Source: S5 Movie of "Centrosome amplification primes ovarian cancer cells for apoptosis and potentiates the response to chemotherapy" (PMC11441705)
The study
The authors use human epithelial ovarian cancer cell lines in which doxycycline switches on extra PLK4 kinase, so that cells acquire more than two centrosomes. They film single cells and their descendants during drug treatment and relate how each cell divides to its later fate.

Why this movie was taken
It is part of the live imaging of OVCAR8 cells exposed to carboplatin, a DNA-damaging drug (136 µM in the text). Left: PLK4Ctl, control cells pretreated with DMSO. Right: PLK4OE, cells pretreated with doxycycline for 72 h to induce extra centrosomes, then replated without it before the drug. Gray: brightfield (single slice). Yellow: H2B-RFP, which labels chromatin and is used to follow chromosomes and chromatin compaction; centrosomes are not labelled. Spinning-disk microscope, 20× objective, one image every 10 min for 72 h; clock in h:min. Scale bar 50 µm.

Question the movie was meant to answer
How do cells with and without induced extra centrosomes behave during 72 h in carboplatin, in terms of division, chromosome segregation and the fate of cells and their progeny, and do the two populations differ?

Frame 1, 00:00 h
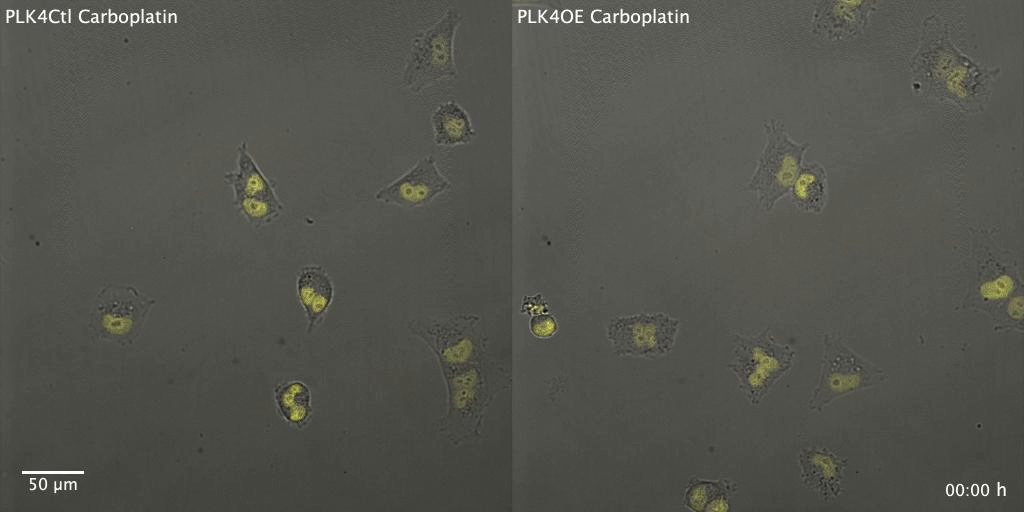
These are ovarian carcinoma cells whose divisions depend on centrosomes, the organelles that organise spindle poles. Two centrosomes normally give a bipolar spindle and two equal chromosome sets. Extra ones, induced here through PLK4, can build multipolar spindles that scatter chromosomes, or cluster into two poles and divide almost normally. Carboplatin adds a second stress: its platinum crosslinks stall replication forks and activate S and G2 checkpoints. OVCAR8 cells are known to carry mutant p53, so they probably arrest poorly in G1 and may reach mitosis with damaged DNA. The movie asks whether extra centrosomes change how such cells divide, arrest or die, either through faulty mitosis or by lowering the threshold for death without it.

At the start, nearly all cells in both populations are in interphase: they are sparse, mostly spread and attached, with decondensed H2B-RFP chromatin surrounding dark nucleoli. I see no clear mitotic figure. Many cells in both populations, controls included, have lobed or paired nuclei, so irregular nuclei alone cannot report extra centrosomes. One PLK4OE cell is rounded, with a smooth bright nucleus and a cluster of granular fragments beside it. It may be dying, or it may simply not have spread after replating; one frame cannot decide.

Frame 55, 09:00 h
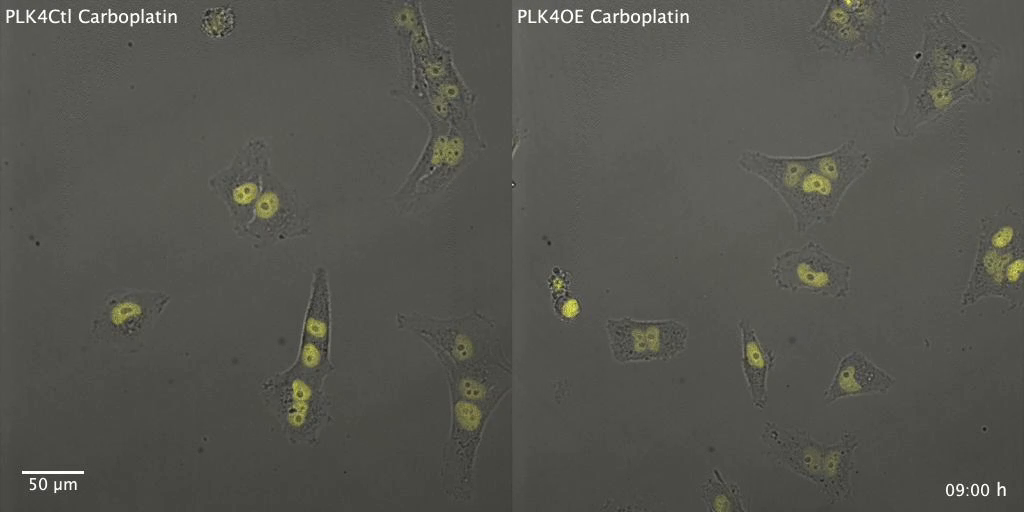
Cells in both populations are still entering and completing mitosis, so carboplatin has not yet imposed a general arrest. Cells dividing this early were probably late in the cycle when the drug arrived, with little time to convert crosslinks into stalled forks.

At least seven PLK4OE cells align a single plate and separate two chromatin masses, two of them near 03:10–03:30, two neighbours in the upper group at 05:10 and 07:30, and others at the edges up to 08:30. Most take roughly an hour. Such bipolar divisions are expected if extra centrosomes cluster or these cells lack them, though small missegregations could be missed. One PLK4OE cell at the lower edge stays round for over 2 h from 00:20, with an unclear outcome. In the controls, two neighbours divide in the same bipolar way at about 05:40 and 06:00.

Some paired nuclei noted at the start belonged to neighbouring cells: one PLK4OE cluster moves apart without a visible mitosis, and a boundary now separates a control pair. The PLK4OE cell with a four-lobed nucleus stays in interphase. The rounded PLK4OE cell stays round with an intact nucleus and no plate, so it is not in mitosis and need not be dying. A granular, rounded cell drifts in and settles at the control edge, its fate open.

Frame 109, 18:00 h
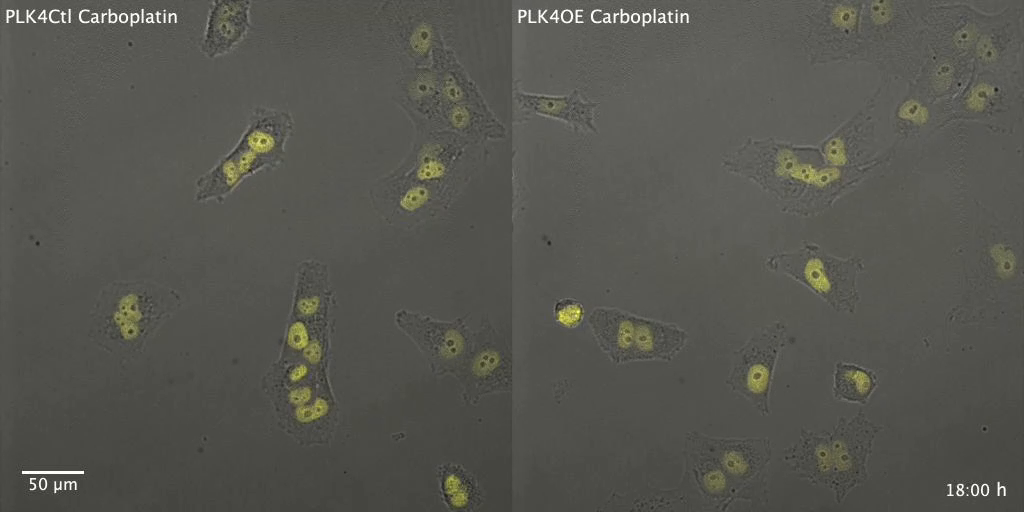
Control cells are still passing the G2 checkpoint and dividing, so 18 h of carboplatin slows the cycle incompletely at most. Five controls form one plate and two chromatin masses: the isolated cell at 12:20–12:50, an edge cell at 14:50–15:10, two cells of the column and one of the upper pair between 16:00 and 18:00. Many were probably in S or G2 when the drug arrived.

Two of these divisions go wrong afterwards. In the isolated pair one daughter nucleus splits into two unequal lobes from 13:40, and the boundary between daughters is no longer visible by 13:50. The edge cell separates its chromosomes and furrows, but by 15:50 both nuclei lie together in one body. Both suggest that cytokinesis regressed, leaving binucleate or multilobed controls without induced extra centrosomes.

In PLK4OE, one cell of the upper group condenses at 11:40, aligns a straight plate by 12:20 and is in clean bipolar anaphase at 12:30, so either its extra centrosomes clustered or it had none. Most others stay in interphase; one retracts without condensing its chromatin, possibly under stress. The granular control cell spreads with decondensed nuclei, so it is alive. So few cells cannot establish a difference.

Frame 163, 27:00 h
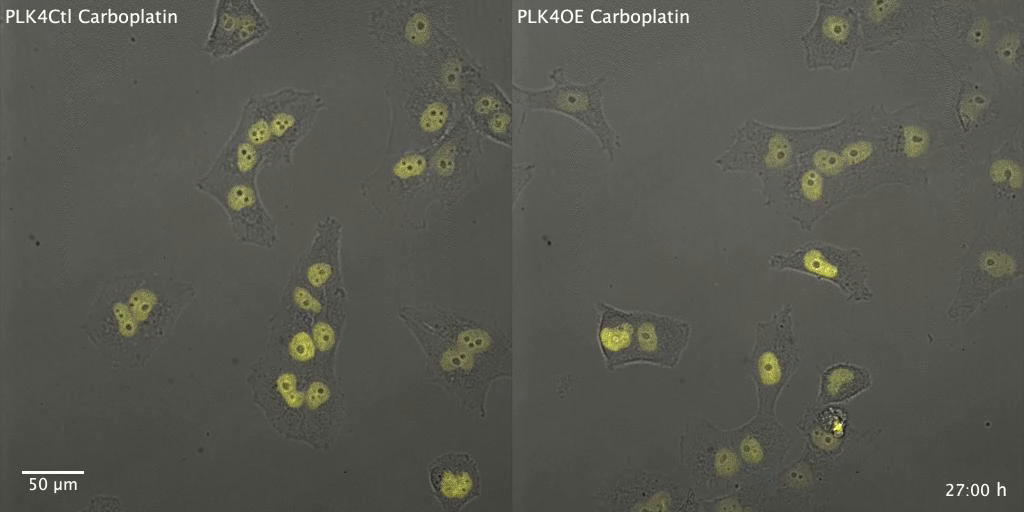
One PLK4OE cell dies, and it does so from interphase. It is one of two adjoining sister cells from the bipolar division near 03:10. Both nuclei are decondensed until 18:40; at 18:50 one cell retracts and turns granular, and by 19:20–19:30 its chromatin is a compact, very bright clump inside a blebbing body that persists, which suggests apoptosis. Its sister keeps an interphase nucleus and survives beside it. No mitosis intervenes for nearly 16 h, so this would fit death through a lowered apoptotic threshold, but it is one event.

The rounded PLK4OE cell beside the paired nuclei reattaches from 19:30 and flattens against its neighbour, and its bright nucleus lies over one of the paired nuclei by 27:00. It never formed a plate while rounded, so it was a poorly attached interphase cell.

Among controls, the undivided upper sibling is in bipolar anaphase at 20:00 and leaves two smaller nuclei, giving four in the group. It is the last division I see here. The column's small nuclei enlarge, and most cells in both populations stay in interphase, consistent with slowed cycling.

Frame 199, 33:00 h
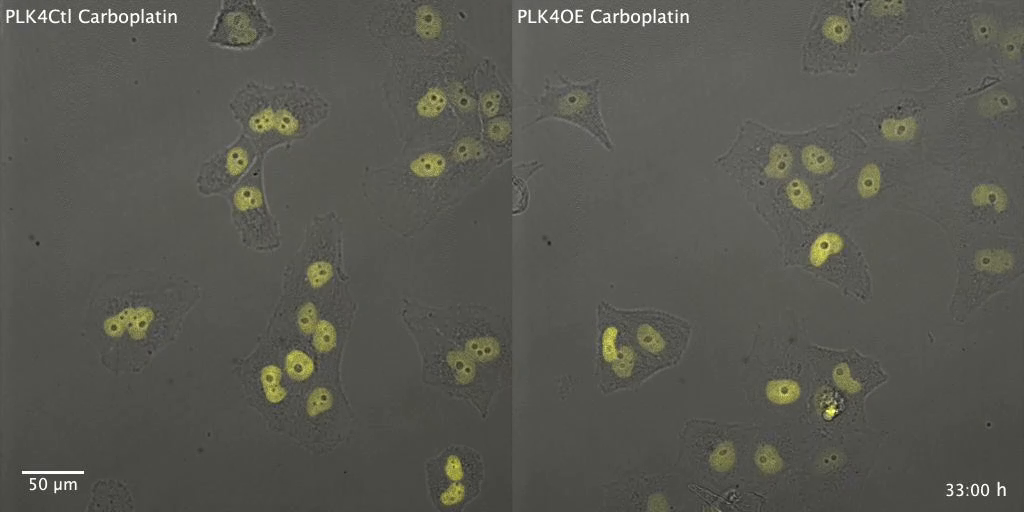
Both populations sit in interphase for these six hours: no cell rounds up around condensed chromosomes and no new death is clear. The quiet contrasts with the divisions before 21 h. Damage carried through replication is probably now holding many cells in S or G2, though nothing here reports cycle phase.

The cells remain attached and motile. The retracted PLK4OE cell beside the apoptotic one spreads again, so its rounding was reversible, while the dead neighbour's chromatin stays clumped and is not cleared. In the upper PLK4OE group, nuclei move apart as cells migrate.

The bright nucleus of the reattached PLK4OE cell becomes curved from about 29:00 and slides off the dimmer nucleus it had overlapped, so three separate nuclei now lie in this cluster. In the controls, the edge cell whose furrow regressed after 15 h spreads, and its two touching nuclei move apart without condensing, which confirms that it is binucleate rather than dividing again. Abnormal nuclei persist in both populations.

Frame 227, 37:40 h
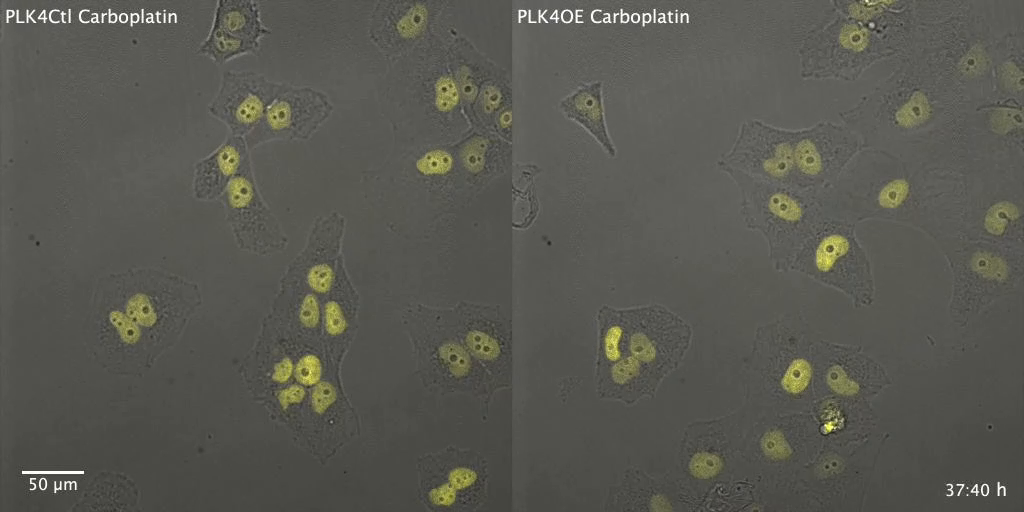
Carboplatin's block is still leaky in the controls: the cell with the notched nucleus at the base of the column enters and leaves mitosis, so the quiet I read as arrest does not hold for every cell. Its chromatin is decondensed at 36:10, a straight plate in a retracted cell at 36:30, two masses by 37:00 and two small nuclei by 37:40. Passing through in little over an hour argues against a long spindle-checkpoint delay. This is a bipolar division, but both daughters are ragged and lobed, perhaps because damaged or poorly segregated chromosomes were enclosed unevenly; very recent nuclear reassembly could also explain this.

No PLK4OE cell visibly divides. The isolated cell retracts into a narrow wedge but keeps decondensed chromatin, so this is not clearly death. At the upper edge a few refractile droplets gather beside intact nuclei, and bright chromatin comes into view only at about 37:40, possibly from a dying cell that is mostly out of view. The earlier apoptotic body persists.

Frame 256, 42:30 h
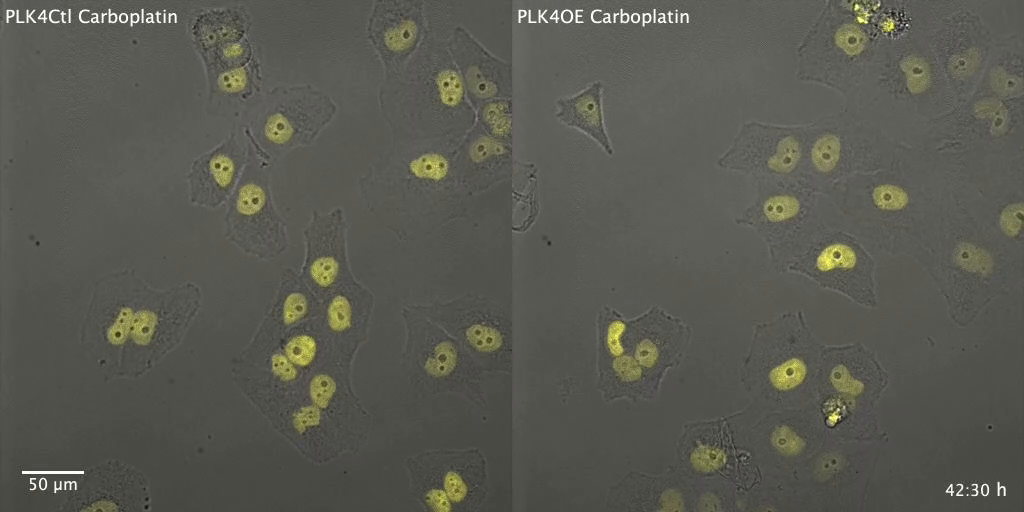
Carboplatin-treated controls are still entering mitosis, while a PLK4OE cell dies straight from interphase. That PLK4OE cell, at the upper edge, still has a faint, decondensed nucleus at 40:40; by 41:00 a granular, shrunken body occupies its place, and its chromatin is compact and bright by 41:40, which suggests apoptosis. A second clump of bright chromatin beside it probably belongs to the dying cell noted earlier. No mitosis is seen first, though this cell's earlier history is unclear. That again fits damage signalling directly to death, but the numbers remain small.

In the controls, one of two adjoining upper cells forms a plate at 39:30, blebs violently as it leaves mitosis at 40:50, and respreads with two small, dim nuclei by 42:10. Blebbing here accompanies mitotic exit and is not death. Its partner rounds at 41:50 and holds a single plate at 42:10–42:30. The paired cells below separate as one migrates up to them.

No PLK4OE mitosis is evident. Of the recent control daughters, one nucleus stays ragged nearly five hours later, favouring a lasting segregation or assembly defect over incomplete reassembly.

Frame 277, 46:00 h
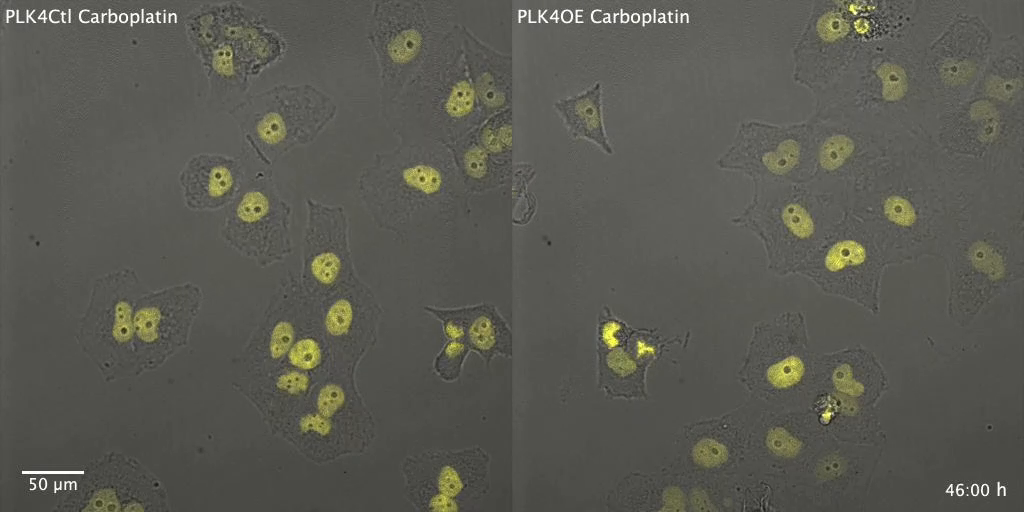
A control cell at the edge, beside a neighbour, passes the G2 checkpoint and divides after more than 44 h in carboplatin, so the block still leaks. Its nucleus is in interphase at 44:20. By 44:50 the cell has a single, straight metaphase plate. The plate turns by 45:20, consistent with spindle rotation, anaphase follows at 45:40, and two chromatin masses lie apart at 46:00. This is a bipolar division without a long spindle-checkpoint delay, though small missegregations would be missed. The upper control cell already in mitosis takes longer: its plate breaks up after 42:50, it blebs violently at 44:30, and it respreads by 46:00 with dim small nuclei. About 2.5 h in mitosis and no clean separation suggest a faulty exit that the cell survives.

In the PLK4OE group of three nuclei, one cell enters mitosis. Its chromatin is decondensed at 45:00, condensed at 45:20 and a three-armed mass from about 45:40 to 46:00, in a contracting cell that does not bleb. A three-armed plate suggests a multipolar spindle, although poles are unlabelled. The curved nucleus beside it turns irregular and compact only at 46:00; mitosis or death remains open. The third stays decondensed.

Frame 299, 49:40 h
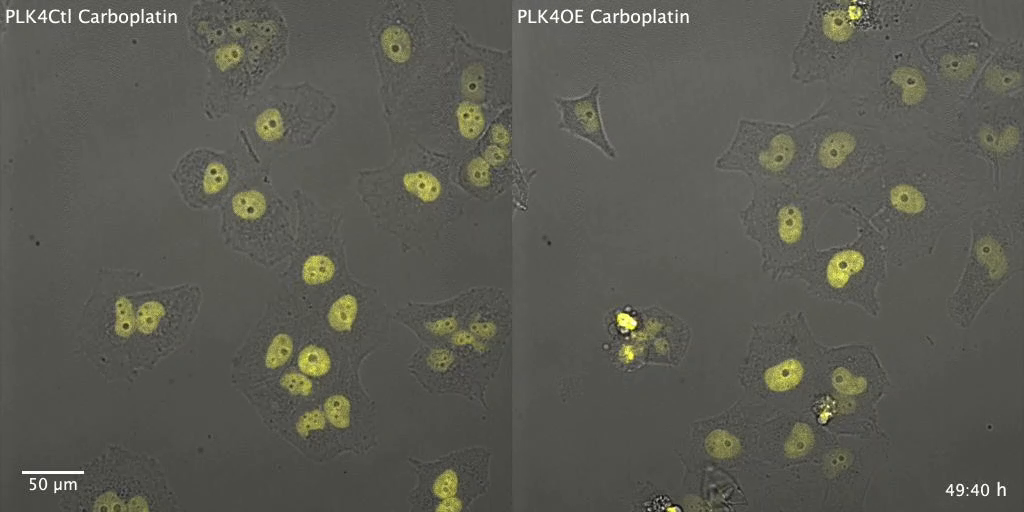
Mitosis and death run side by side in the PLK4OE trio. The cell with three-armed chromatin pulls it into about three masses at 46:30 while its body bulges into lobes; by 46:50 the lobes merge, and irregular, clustered nuclei sit in one respread cell by 47:50. This strongly fits a multipolar anaphase with failed cytokinesis, though spindle poles are unseen. The cell with curved chromatin instead blebs from about 46:20 and becomes a bright clump that never reopens, consistent with apoptosis from interphase. The third cell is decondensed until about 47:50, then condenses by 48:10 and rounds. Its ragged chromatin finds no stable plate and starts to scatter by 49:40, so a troubled mitosis is likelier than apoptosis. At the lower edge, an interphase cell becomes a granular body by 47:40 with bright chromatin by 47:50, suggesting another death without visible mitosis.

In the controls, the dividing cell's neighbour also forms one plate at 46:30, reaches anaphase at 47:20 and leaves separate small, lobed nuclei by 47:50. The upper control cells stay spread with several small nuclei, the products of their recent mitoses.

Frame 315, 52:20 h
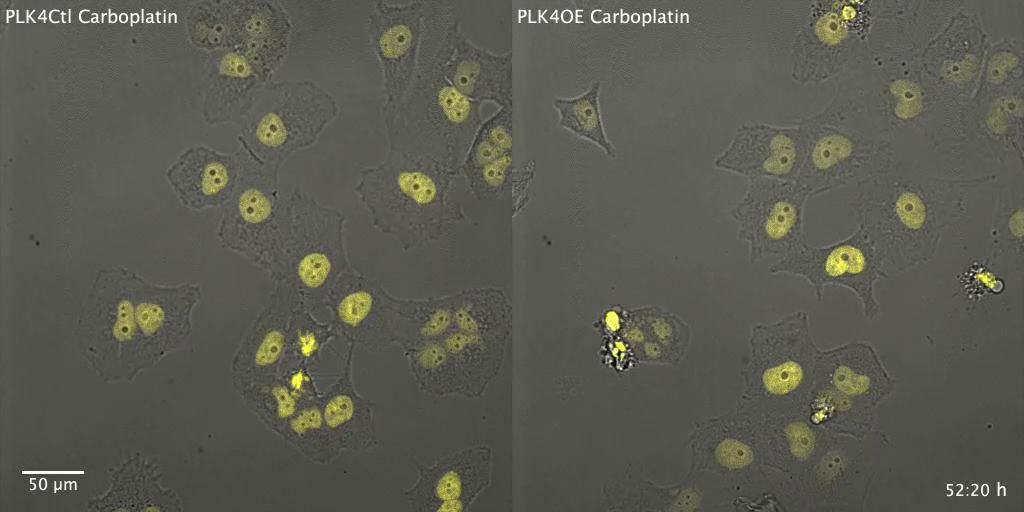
Carboplatin-treated controls still divide while PLK4OE cells keep dying. In the column, a control nucleus turns granular at 50:30 as its chromatin condenses, and the cell forms a single, uneven plate by 51:00. The chromatin elongates at 51:50, a furrow pinches the cell at 52:00, and two masses lie well apart at 52:20, so this is a bipolar division without a long spindle-checkpoint delay. Both masses have ragged edges with points facing each other, which suggests damaged or trailing chromosomes.

In PLK4OE, the elongated cell near the edge is spread with a decondensed nucleus at 50:30; by 50:40 it has shrunk, and by 51:00 it is a blebbing body with collapsed chromatin. Such speed, with no mitotic figure seen, favours apoptosis from interphase.

The third trio cell dies differently. Its condensed chromatin scatters through the rounded cell at 50:00–50:30 and breaks into clumps among blebs at 50:40, about 2.5 h after condensing, so it dies during or just after a failed mitosis. Its multinucleated neighbour survives.

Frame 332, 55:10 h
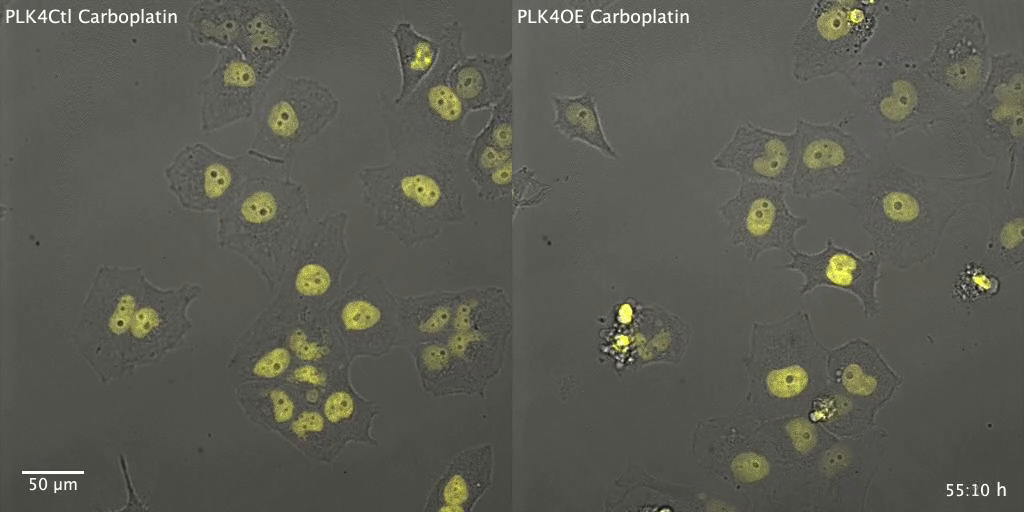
The dividing control cell in the column completes mitosis quickly but not cleanly. Its two chromatin masses are already dimmer and decondensing by 52:50, and by 55:10 they are ragged, lobed nuclei with a small, faint round body between them and their neighbours. That body could be a micronucleus, which would fit a lagging or broken chromosome left out of the main nuclei, as expected when crosslinked DNA enters anaphase. Carboplatin damage can therefore be passed on through a bipolar division.

Another control cell, near the upper edge, is spread with decondensed chromatin until 54:40, then retracts by 55:10 as its chromatin becomes bright and clumped. This could be mitotic entry or early apoptosis.

In PLK4OE, no cell divides or clearly dies. One cell slowly contracts while its notched nucleus becomes smaller, brighter and more deeply cleft, which suggests mounting stress, although late G2 or prophase remains possible. The multinucleated cell survives beside its dead neighbours, its nuclei still decondensed.

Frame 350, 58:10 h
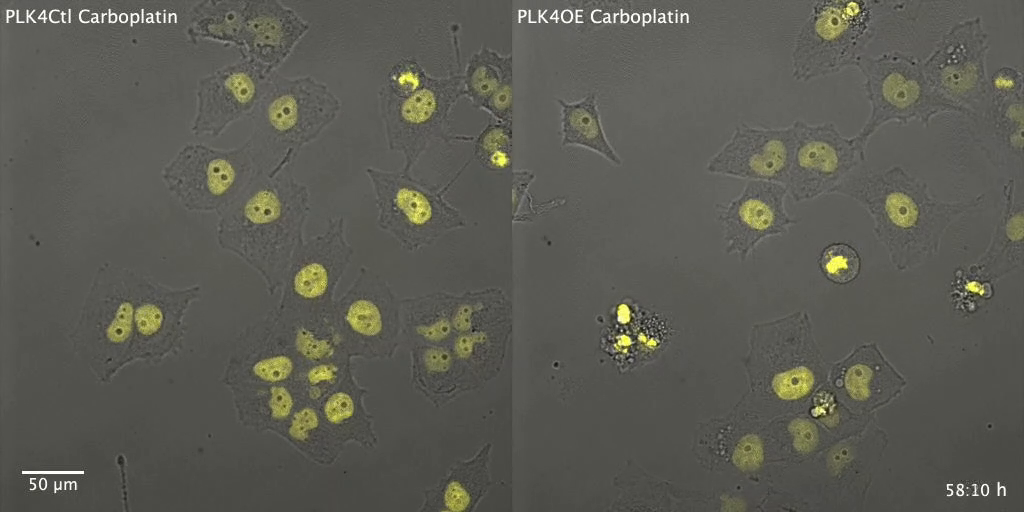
Damaged cells now reach mitosis but stall there, in both populations. The retracted control cell near the upper edge was entering mitosis: it is round with a plate by 55:40, the plate changes orientation, and by 58:10 its chromatin is a ragged arc with no anaphase seen. Nearly 3 h without separation contrasts with most earlier control divisions and suggests the spindle checkpoint is holding it, probably over poorly attached or damaged chromosomes.

In PLK4OE, the cell with the cleft nucleus was in late G2 or prophase rather than dying: still spread at 57:10, it is round with irregular, compact chromatin from 57:20. An edge cell rounds at 56:00 and keeps a plate from about 56:20 to 58:10.

The multinucleated PLK4OE cell dies from interphase, its nuclei collapsing amid blebs between 55:40 and 56:10, about 9 h after its probably multipolar mitosis. Missegregation may have contributed, but carboplatin alone could explain this death.

A control cell at the edge rounds with newly condensed chromatin at 58:00; mitosis or death remains open.

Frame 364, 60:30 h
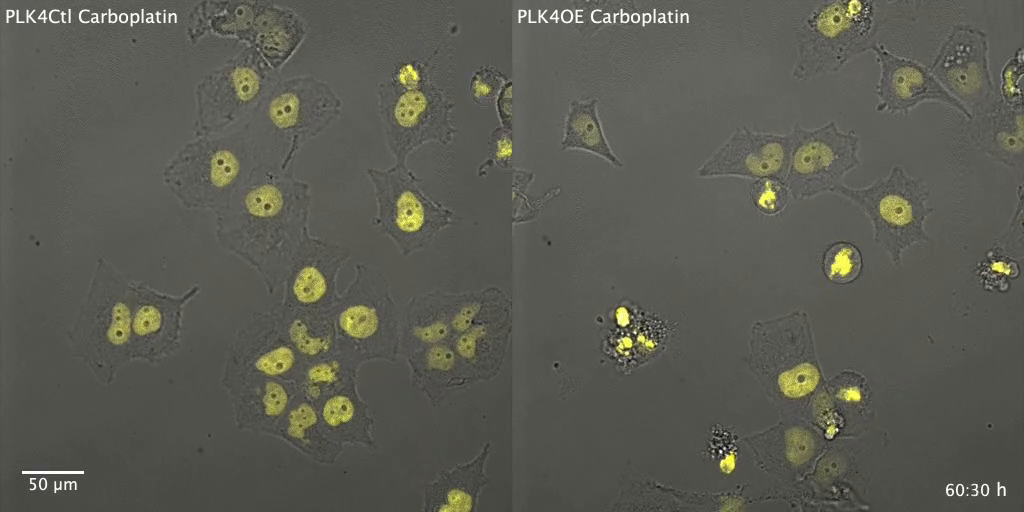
Mitotic arrest deepens in both populations, while one more PLK4OE cell dies without passing through mitosis. The upper control cell has been condensed since about 55:20, its chromatin shifting between plate, ring and arc without anaphase; about 5 h suggests sustained spindle-checkpoint activity, probably over chromosomes that cannot attach stably. Two neighbouring controls at the edge are also in mitosis, the lower rounded with compact chromatin by 58:20 and the upper with a plate at 58:40. In both, the chromatin is irregular by 60:30 with no anaphase.

The isolated round PLK4OE cell has stalled for about 3 h with irregular chromatin. The PLK4OE edge cell loses its plate after about 4 h: by 60:20 its chromatin is one broad, dimmer mass with no separation seen, which suggests it is slipping out of mitosis. A spread PLK4OE cell beside the pair rounds at 59:30, has a plate by 59:40, then uneven chromatin by 60:30. Multipolarity is possible, but no poles are visible.

A vacuolated PLK4OE cell goes from interphase at 58:20 to a blebbing body with collapsed chromatin by 58:30, consistent with apoptosis from interphase. Another, with a notched nucleus, rounds and condenses between 60:10 and 60:30; mitosis or death remains open.

